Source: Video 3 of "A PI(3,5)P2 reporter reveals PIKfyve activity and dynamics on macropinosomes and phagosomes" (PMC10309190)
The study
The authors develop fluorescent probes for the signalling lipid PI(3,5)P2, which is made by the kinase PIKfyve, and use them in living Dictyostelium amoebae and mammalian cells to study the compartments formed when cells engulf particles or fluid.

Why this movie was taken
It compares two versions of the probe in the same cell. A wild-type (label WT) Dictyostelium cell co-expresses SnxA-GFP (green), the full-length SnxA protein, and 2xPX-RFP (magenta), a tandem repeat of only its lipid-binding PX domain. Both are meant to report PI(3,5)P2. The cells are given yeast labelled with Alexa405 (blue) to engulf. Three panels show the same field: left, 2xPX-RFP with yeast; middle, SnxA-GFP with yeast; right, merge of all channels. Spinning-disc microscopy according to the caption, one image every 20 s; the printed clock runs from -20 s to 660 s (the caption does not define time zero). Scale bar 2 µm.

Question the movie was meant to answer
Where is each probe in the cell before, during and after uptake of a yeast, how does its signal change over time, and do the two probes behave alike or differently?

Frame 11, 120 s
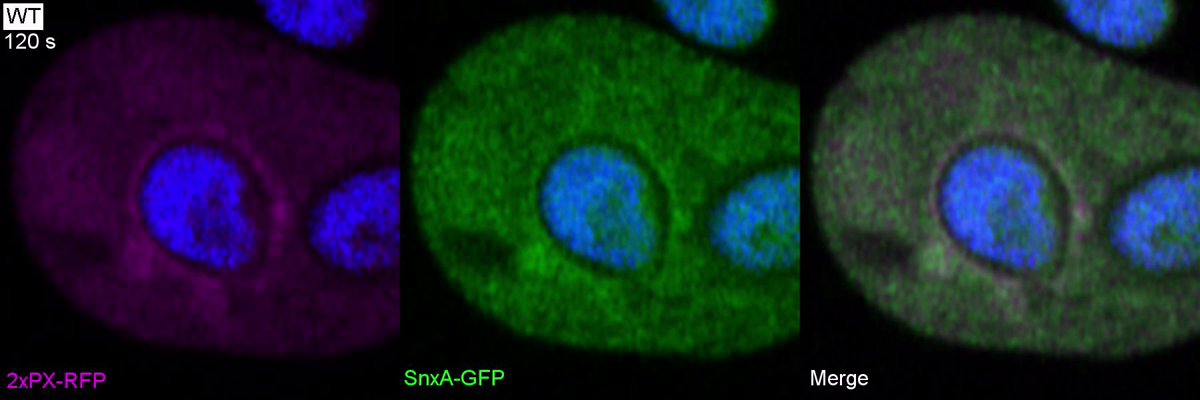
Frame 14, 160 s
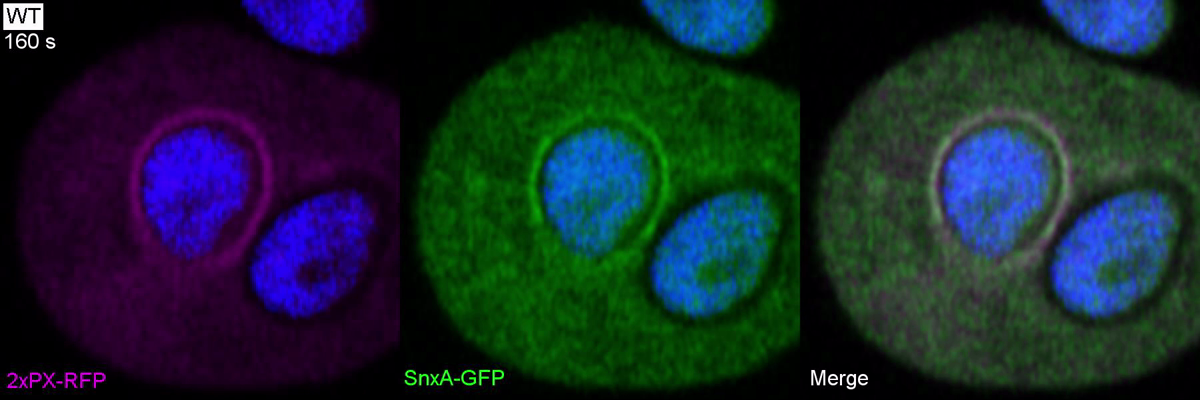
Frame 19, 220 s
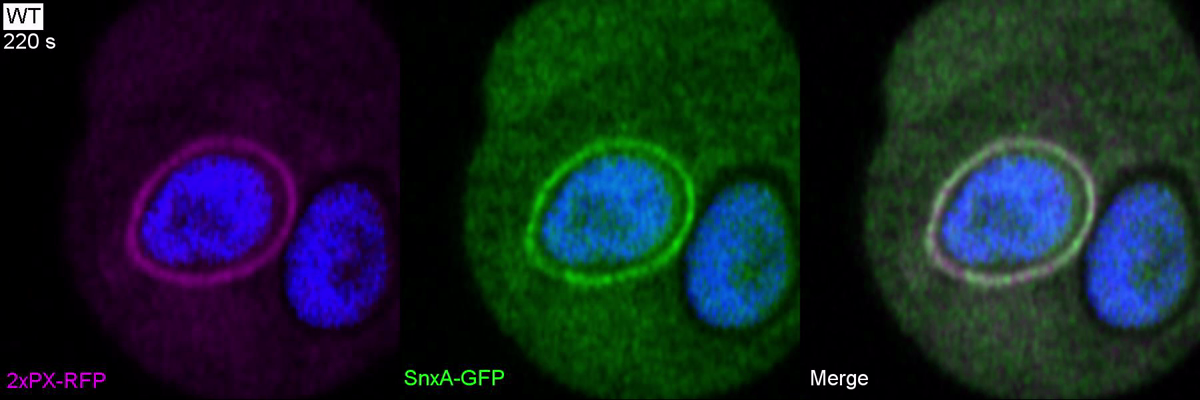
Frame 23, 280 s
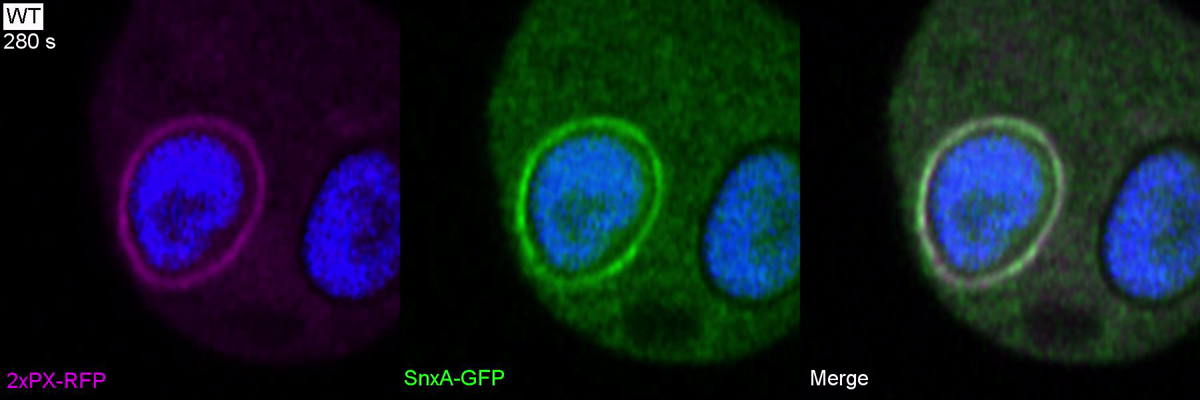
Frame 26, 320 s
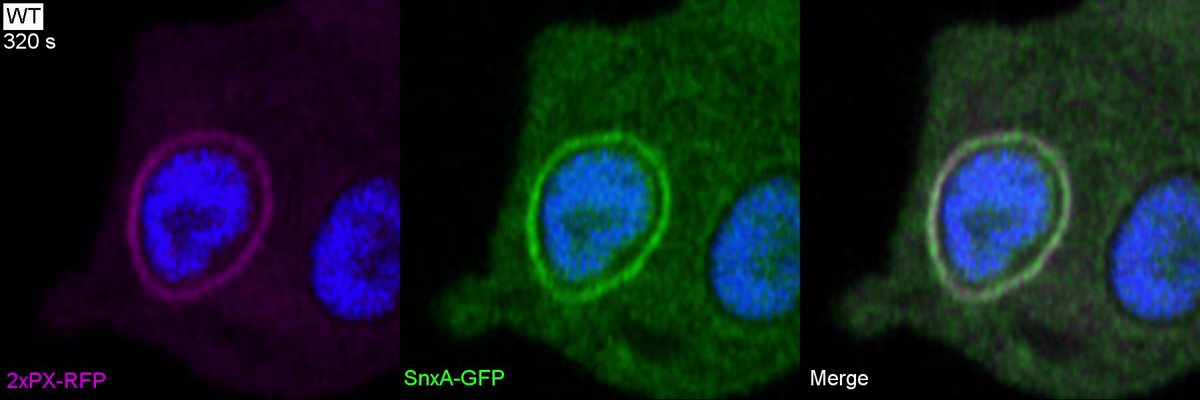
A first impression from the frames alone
Two phagosomes in one cytoplasm acquire very different PI(3,5)P2 signals, one strong and early, one faint and late. Frames: the first phagosome goes from a trace (100-120 s) to a bright ring of both probes by 200 s. The second looks enclosed by 160 s but shows only a faint broken rim from about 320-340 s, and stays far weaker to 660 s. Both probes agree, and the comparison is within one cytosol, so probe expression and bleaching cannot explain it. Known: PIKfyve uses PI3P and phagosomes mature individually. Inference: PIKfyve or its substrate may be limiting, the first phagosome may act as a sink for enzyme, vesicles or free probe, or the second may have sealed late or incompletely outside this plane. Successive meals might compete for maturation machinery.

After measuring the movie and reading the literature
Two swallowed yeasts get unequal lipid tags
In one amoeba that swallowed two yeasts in turn, the compartment around the second yeast gained only about a quarter to a half as much of a maturation lipid signal as the first, but its timing may be normal, and in the only other usable pair the later meal reached full strength.

What could not be tested comes first: when the second yeast sealed, what lies outside the single plane, and whether meal order matters across cells. The amplitude difference below is seen in one cell, and the only other usable pair goes against it.

The amoeba in Video 3 takes in one yeast at clock 0 s and holds a second, fully surrounded in plane, by 160 s. I traced both and compared the rim with nearby cytosol, subtracting each compartment's own pre-recruitment profile. The first rim peaks at an excess of 1.11 times cytosol for SnxA-GFP and 1.47 for 2xPX-RFP. At 320-400 s it still has 0.98 and 1.29, the second 0.36 and 0.33. Pooled nulls lie within 0.03 of zero, single null frames within 0.15. The second thus carries 25-36% of the first by ring mean and 36-47% by profile peak. Its halo is sharp at 300-400 s, and its far side, cropped until 420 s, is not brighter when it comes into view. Later frames do change plane.

Lateness is not established. The first rim is half-risen 150-160 s after enclosure, the second about 140 s after it is first seen surrounded. It was out of frame at 40-80 s and could have sealed earlier, so a delay is neither needed nor excluded.

Do successive meals compete? In Video 7 another cell takes two yeasts in turn. Its second rim appears late, but as focus returns, and then matches the first at about twice cytosol. PIKfyve-GFP is seen on the second compartment as it fades from the first, which fits a shared pool or two independent programmes; the second was out of focus just before. By its label that cell is a knockout rescued with tagged enzyme, so a limiting supply is neither proved nor excluded. In Video 4 one unmarked cell shows bright and faint SnxA rims together, ages unknown.

The simplest account, about even odds, is individual variation, known for acidification and lysosome fusion in macrophages. Uneven macropinosome delivery is a plausible, untested source. Probe depletion is a poor explanation, although cytosolic GFP drops about 24% as the first rim forms.

The source paper plots one phagosome from this movie and does not discuss the second, visible in Fig. S4G. I found no report of PI(3,5)P2 by meal order. This is a lead for counting paired meals, not evidence for competition.

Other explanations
1) Meal order (limiting PIKfyve or vesicle supply), about 15%. For: second ring weaker in both probes (1 cell); in Video 7 PIKfyve-GFP is seen on the second phagosome at about 90-140 s as it fades from the first, with lower peak contrast (1.57 v 1.78), and 2xPX appears late (about 220-230 s). Against: full final amplitude in Video 7 (1 of 1 pair). Caveats: by panel label that cell is a knockout rescued with PIKfyve-GFP, so enzyme may not limit; its second yeast was out of focus at 40-80 s, so an earlier arrival could be missed, and it refocused at 220-230 s when the ring appears; the GFP ratio around it stays at 1.2-1.37 to the end, so release is not clean in my measure.

2) Plane, crop or halo artefact, about 12%. For: single plane, far rim cropped until 420 s, common step at 420 s, ratio changes with measure. Against: sharp halo at 300-400 s, similar baselines (0.61 v 0.54), no bright rim when the whole outline is visible.

3) Probe feedback, about 10%. 2xPX dominantly causes loss of both reporters after about 3 min (authors), which might blunt a later phagosome. Untested.

4) Incomplete sealing until about 300 s, about 5%. For: sealing not seen. Against: surrounded by cytosol in plane from 160 s.

5) Free-probe depletion, about 3%. For: cytosolic GFP falls about 24% from 100 to 200 s as the first ring forms (87 to 67) while the first yeast's interior green does not. Against: for simple binding the ring/cytosol ratio should not depend on free probe, and the first ring stays bright meanwhile.

The remaining 5% is left to causes not considered, such as differences between the two yeasts.

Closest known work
Nearest: PMC9512794 (opened). Acidification and lysosome-fusion rates vary widely between phagosomes of the same macrophage, correlated with motility. Same: individuality within one cytosol. Differs: macrophages; no PI(3,5)P2 and no meal order in the passages read. What is left as new is only that such inequality is visible for PI(3,5)P2 in one Dictyostelium cell.

PMC13143211 (opened): same probe and organism; SnxA/Rab7-positive macropinosomes dock and fuse with phagosomes, so PI(3,5)P2 comes from synthesis plus delivery; a PIKfyve-independent Rab7 pool is suggested to become limiting as phagosome size grows. Differs: no comparison of two phagosomes in one cell in the passages read.

PMC10309190 (source, opened): onset about 2 min on average.

PMC6382210 (not opened; abstract): PIKfyve in Dictyostelium phagosome maturation.

Searches on sequential meals, phagosome individuality and lysosome exhaustion showed no report of PI(3,5)P2 by meal order; they cover only titles and abstracts of open papers.

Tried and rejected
First profile script crashed and was rewritten. Raw peak/cytosol (2.0 v 1.3 GFP, 2.4 v 1.4 RFP) was replaced by baseline-subtracted excess because the dark halo dilutes a faint ring; two versions give different ratios and both are reported. Bleaching alone was rejected: both rings are compared with the same cytosol. 'Late' was not accepted for lack of a sealing time. Video 7's delay was not counted as a clean repeat because a focus change coincides with the ring's appearance.

